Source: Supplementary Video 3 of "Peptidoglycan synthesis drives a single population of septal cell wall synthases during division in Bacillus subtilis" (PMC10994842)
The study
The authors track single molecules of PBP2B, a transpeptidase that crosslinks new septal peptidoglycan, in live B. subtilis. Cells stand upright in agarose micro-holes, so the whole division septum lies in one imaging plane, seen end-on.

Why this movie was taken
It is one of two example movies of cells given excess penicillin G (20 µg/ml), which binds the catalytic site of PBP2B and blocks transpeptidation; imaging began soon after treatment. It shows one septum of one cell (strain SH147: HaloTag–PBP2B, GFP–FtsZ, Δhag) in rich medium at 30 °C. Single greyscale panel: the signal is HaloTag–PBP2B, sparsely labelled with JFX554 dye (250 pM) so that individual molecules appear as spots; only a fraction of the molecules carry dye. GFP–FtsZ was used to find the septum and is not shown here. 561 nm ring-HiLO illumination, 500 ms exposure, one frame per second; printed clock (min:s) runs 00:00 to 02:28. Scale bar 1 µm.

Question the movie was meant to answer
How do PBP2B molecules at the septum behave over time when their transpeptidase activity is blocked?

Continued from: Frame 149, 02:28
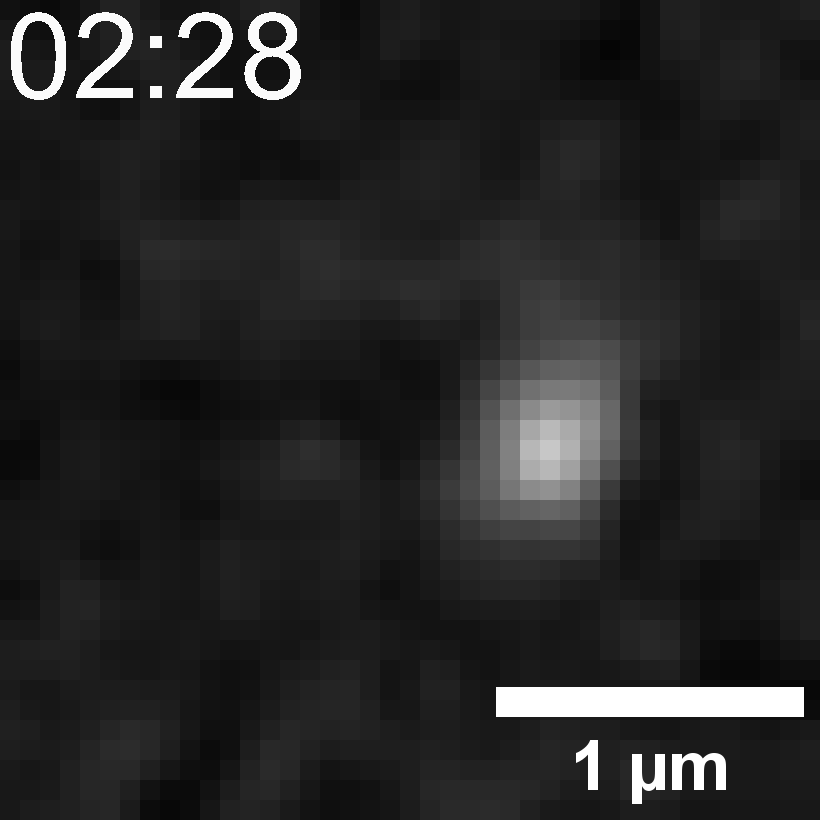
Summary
PBP2B crosslinks new glycan strands into the septal wall, alongside the strand polymerase FtsW, while FtsZ filaments treadmill beneath. Penicillin G acylates the catalytic site of PBP2B, so crosslinking should stop.

At 00:00 three labelled molecules are probably held around the septum, on sides about 0.9 µm apart. One keeps its place until at least 00:13 and disappears by 00:15. The other two stay on opposite sides, nearly motionless, until each is lost within about two seconds, by 01:31 and 01:50. Most of their small residual shift is shared, so it is probably drift of the cell. Bleaching, blinking or release could each explain the losses. After about 8 s without a clear spot, a fourth signal appears at 01:58–01:59 and stays nearly still until 02:28. No signal visibly travels around the ring.

The blocked enzyme therefore seems to stay bound at the septum without advancing, for at least 109 s in one case. Neither the tether nor FtsZ treadmilling can be seen.

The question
When transpeptidation is blocked, the labelled PBP2B molecules at this septum stay in place instead of moving around it. Frames 00:00, 00:35 and 01:13 show two molecules holding their positions, and 01:59 and 02:28 show the same for the late signal. At 10–40 nm/s, the longest-lasting molecule would have covered 1.1–4.4 µm.

The paper's example movies support blaming the drug. In the two untreated septa, tracked molecules move at typically 11–13 nm/s and reverse direction, although one lingers within about 40 nm for 34 s. The second penicillin G septum is as still as this one. In an example with PC190723, which stops FtsZ treadmilling within seconds (PMC8079713), a PBP2B molecule still moves at roughly 7–16 nm/s. In other work FtsZ itself keeps treadmilling for minutes under penicillin G (PMC8079713). Together these favour motion powered by synthesis rather than by FtsZ.

The movie answers clearly for these few molecules, but only partly for the wider question. They were immobile from the first frame, so it shows no switch from moving to stopped, and single examples do not replace many tracks with FtsZ imaged alongside.

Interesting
The fourth signal appears within about 60 nm of where the first molecule vanished over 100 s earlier, and settles about 40 nm from it. It could be the same dye recovering, which would make that enzyme stationary throughout, or a new enzyme docking at a favoured site. Confidence is low, since one coincidence may be chance. Dye blinking in fixed cells and two-colour pulse labelling would test it.

Blocked PBP2B can stay bound far longer than the roughly 8 s reported for FtsZ subunits (PMC11473364). An unfinished strand or the divisome may hold it. Long retention is well supported here, but its cause is a guess. Tracking acylation-resistant PBP2B under the drug, or FtsW mutants, would help.

Penicillin G does not directly block FtsW polymerisation, yet PBP2B stays still. Polymerisation may depend on crosslinking, or FtsW may continue without PBP2B. In Staphylococcus aureus, the beta-lactam imipenem only halves the speed of FtsW (PMC10994846), so the coupling may differ between species or drugs. Confidence is low, because FtsW is unseen here. Tracking both proteins together and measuring septal glycan synthesis would distinguish these.

